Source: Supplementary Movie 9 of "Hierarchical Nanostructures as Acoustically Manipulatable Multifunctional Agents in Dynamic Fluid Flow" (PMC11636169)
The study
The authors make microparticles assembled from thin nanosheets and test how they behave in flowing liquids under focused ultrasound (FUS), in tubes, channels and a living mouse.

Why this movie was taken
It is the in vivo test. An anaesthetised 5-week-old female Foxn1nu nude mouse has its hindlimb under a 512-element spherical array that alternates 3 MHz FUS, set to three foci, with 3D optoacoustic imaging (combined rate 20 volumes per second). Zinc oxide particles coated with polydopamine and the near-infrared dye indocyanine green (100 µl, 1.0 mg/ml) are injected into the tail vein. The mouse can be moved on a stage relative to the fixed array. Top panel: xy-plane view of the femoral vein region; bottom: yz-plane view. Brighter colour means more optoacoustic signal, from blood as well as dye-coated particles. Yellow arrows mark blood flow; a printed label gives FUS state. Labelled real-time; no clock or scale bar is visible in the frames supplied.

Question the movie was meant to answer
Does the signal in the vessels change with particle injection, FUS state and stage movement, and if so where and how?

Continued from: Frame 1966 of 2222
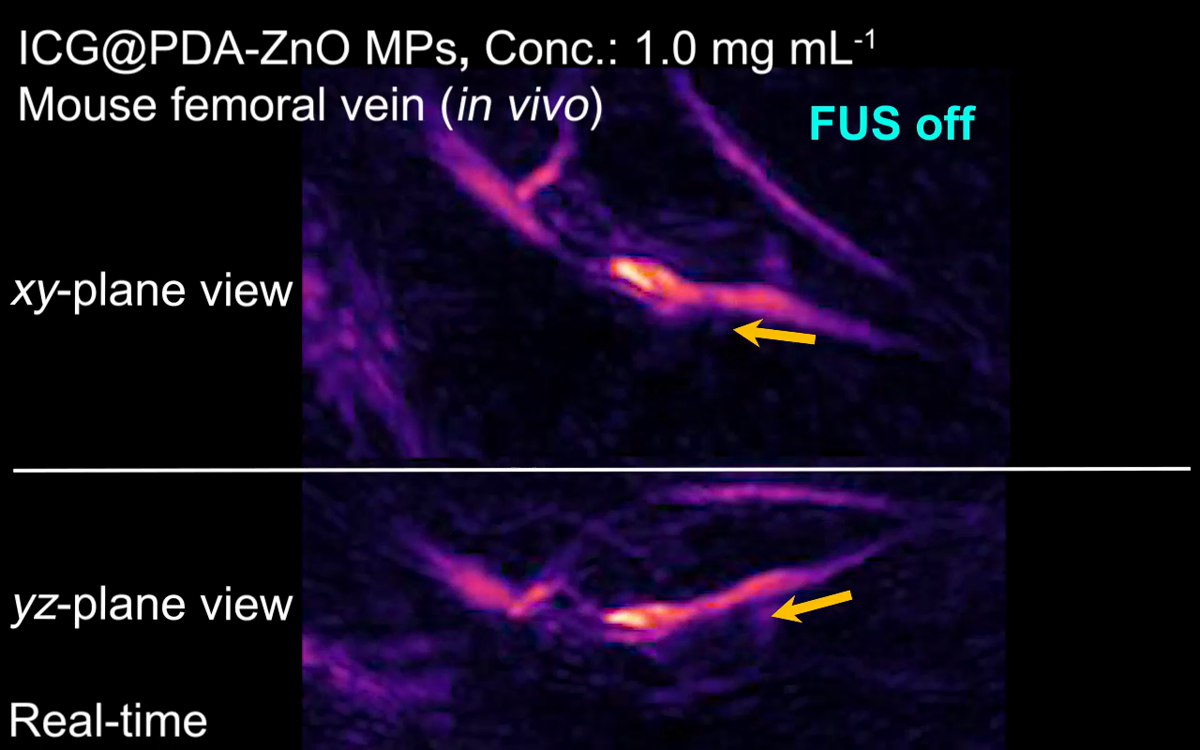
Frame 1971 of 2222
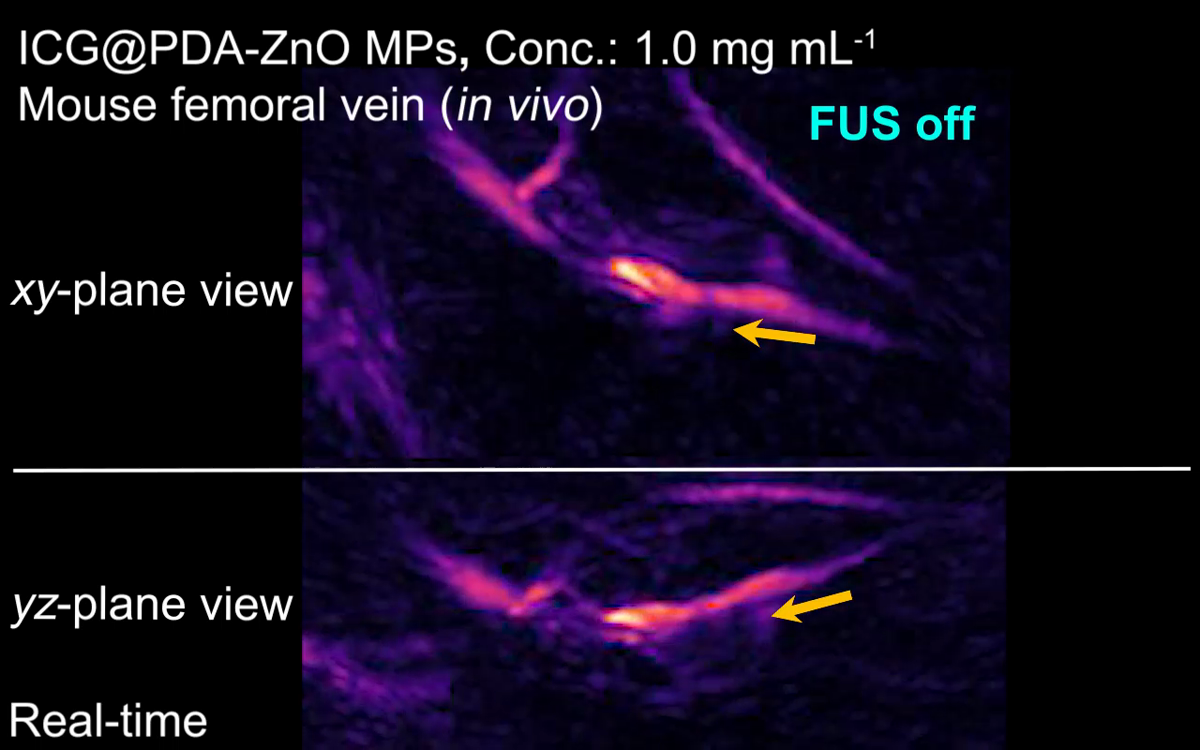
The femoral vein again shows little change with ultrasound marked off. The remnant clump near the former focus 2 keeps its brightness in both planes, and the dim gap toward the junction persists. The clump's leading edge moves on very slightly downstream, in line with its earlier creep. Other small differences, in its outline and at the faint upstream end of the vein, are no larger than the usual variation between neighbouring frames.

This adds little to the earlier reading. The creep is too slow for a loose group drifting with the flow and does not suit material firmly lodged in place, so particles moving along the wall, or a signal pattern slowly relaxing in steadily replaced blood, fit better. The unchanged tributary, second vessel and vein beyond the gap indicate that the limb is essentially still and that no new absorber is arriving.

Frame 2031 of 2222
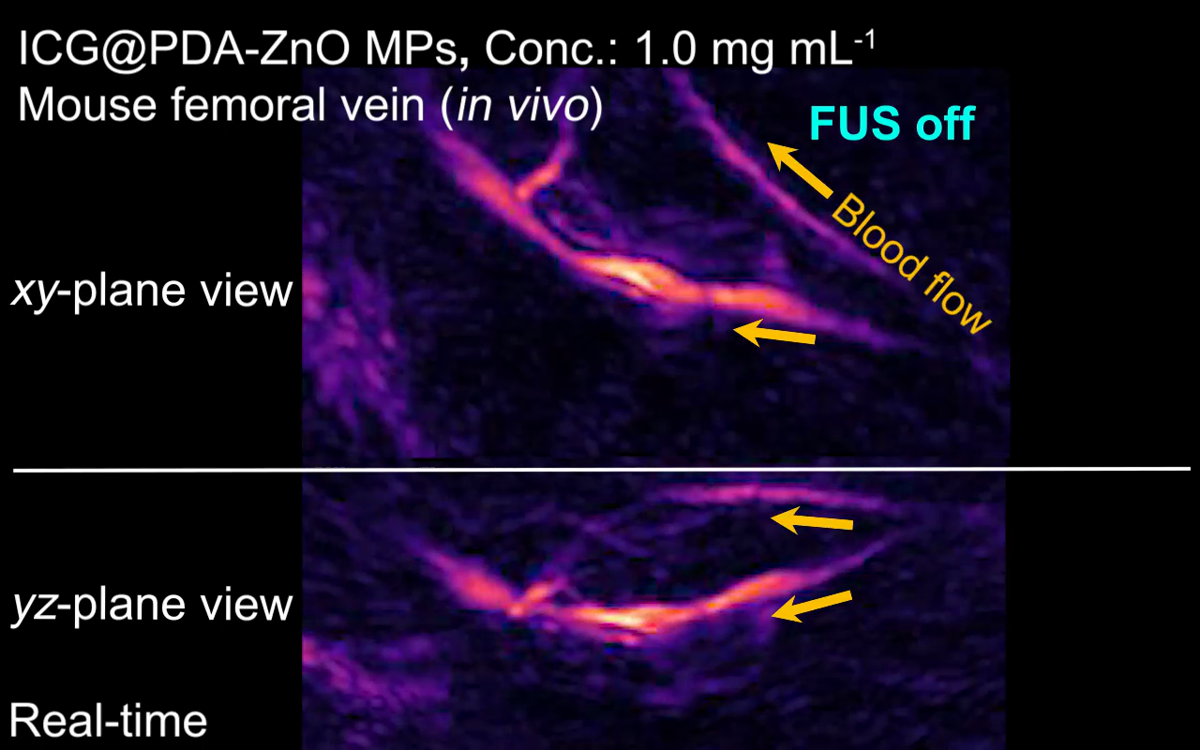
The femoral vein now regains a continuous signal with ultrasound still marked off, as expected if blood flows through a vessel no longer holding particles at separate foci. The remnant's bright part and leading edge advance steadily downstream and close the gap from its upstream side, leaving a smooth, unbroken vein in both planes. As the gap closes, brightness evens out, and the brightest part is again further back in the stretch, so the clump spreads rather than leaving as a compact bolus. Loosened particles carried slowly along the wall could do this; so could a narrowed segment relaxing or a reconstruction effect fading as the vein cools, since haemoglobin should have filled the gap anyway. Refilling argues against a lasting clot. The other vessels also look somewhat brighter, but each frame is scaled to its own brightest point, so this need not mean more absorber.

The second vessel is now marked with blood flowing in roughly the same direction as the femoral vein. It is therefore probably another vein, since a limb artery would normally run the opposite way. It and the tributary hold their positions, so limb movement is an unlikely cause.

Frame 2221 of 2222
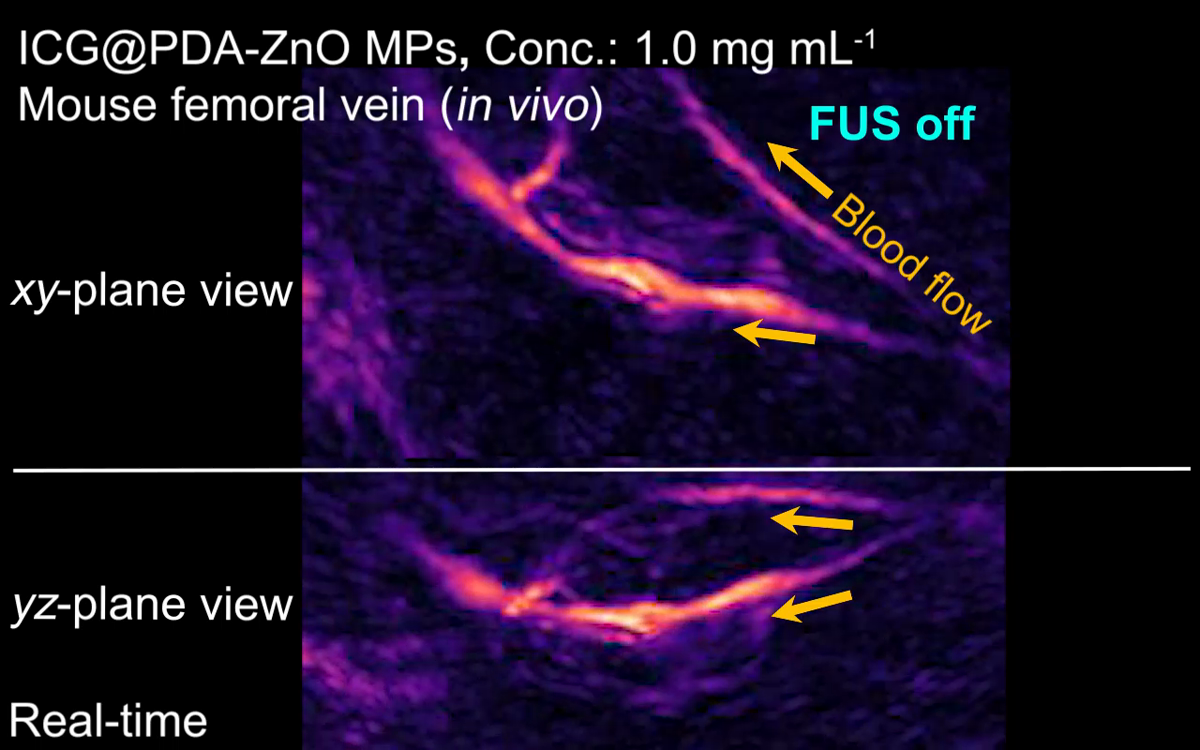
The femoral vein keeps carrying blood as one continuous vessel with ultrasound off, and the three separate foci do not re-form. Signal stays continuous from upstream through the junction, and the gap does not return, so lasting blockage is unlikely. The loss of lasting spots after switch-off is consistent with reversible trapping, although cooling or the end of interference could contribute.

A compact, very bright point with a ring briefly appears at the vein's edge beside the former bright stretch, in both planes, and is soon gone; weaker rings recur there. A particle cluster passing through a sensitive zone could do this, but similar points flashed before injection, so particles are not required. Everything else dims for that moment and returns afterwards, because each frame is scaled to its own brightest point.

All vessels and the background read brighter by the end, which is mostly that same scaling. The vein's brightest stretch again lies where it did before injection, allowing for the limb's new position. It stands out much less, because the vein upstream is now nearly as bright and has gained on the second vessel since the start. Circulating dye or particles could explain this, but so could warming or the changed position in the array, so retained particles remain unproven.

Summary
The femoral vein drains blood from the hindlimb. Haemoglobin gives it optoacoustic signal, and injected dye-coated particles should add to this. By frame 161 one stretch was already brightest, and it lengthened downstream before injection. At injection (about 421) a diffuse band brightened beside the limb, where a fainter one had stood at the start; it lengthened by 476, then slowly faded. A row of fixed beads formed in the vein between about 476 and 606 and strengthened by 846, with focused ultrasound marked on for much of that last interval.

The authors marked three beads as foci (986). They persisted at 1146. The limb then shifted upstream and back before manoeuvring was labelled, as a gap opened (1336) and bridged (1471). During labelled manoeuvring (1471–1591) the limb moved downstream while one spot stayed nearly fixed. From just before the off label the beads slid slowly downstream and faded (1771–1941), leaving a creeping clump and a gap. By 2031 the vein was continuous, and it stayed so to 2221. Radiation force opposing venous drag may explain the spots, but ultrasound acting on blood alone could explain much of the pattern.

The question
Partly. Injection brought the diffuse band (421–476) but no clear bolus in the vein. The femoral vein upstream of the gap brightened relative to the second vessel, beginning before the band appeared and largely complete by 606; any general rise later is modest, because each frame is scaled to its own brightest point. Spots sat at the marked foci with ultrasound on (986–1146), but they began to form before the label. During stage movement the spot at the new focus 1, where focus 2 had been marked, moved about a quarter as far as the limb (1516–1591), arguing against wall adhesion there; site 3 behaved less consistently. With ultrasound off, beads moved downstream with the limb still and disappeared (1771–1941), and smooth signal returned by 2031. This sequence is compatible with reversible trapping. It is not conclusive: heating or interference would also stay with the foci, the downstream drift was probably far slower than blood, and this movie has no particle-free ultrasound control. Movie S8 does: there, ultrasound before any particles already left a dim gap at its focus, with beads beside it. Ring-like signal at the site called trapped particles appeared there only after injection.

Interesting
1. After ultrasound stopped, beads, clump and gap all drifted slowly downstream, and the gap closed (1771–2031). Released particles rolling along the wall, or a pattern relaxing as the vein cools, could do this. Heating is known to change optoacoustic amplitude and to distort images through the speed of sound [PMC10203775]. Confidence in the drift is high, in its cause low. Thermometry, Doppler and the same switch-off without particles would separate them.

2. On the displayed scale, the femoral vein upstream of the gap rose from about 1.2 to 2.2 times the second vessel's brightness by 606, before ultrasound was labelled, and was about 1.9 at 2221. Warming, unlabelled ultrasound, changed detection or circulating dye could contribute. Confidence in the relative rise is moderate. Multiwavelength imaging could separate dye from haemoglobin.

3. The injected band lingered well beyond the injection label and fills the outline of a fainter band seen at the start, so it is probably an existing vascular bed. In rats, tail-vein injections can be diverted into tail and pelvic venous plexuses [PMC2009345]. Confidence is moderate for retention, low for site. Imaging the tail and pelvis, then histology, could locate it.

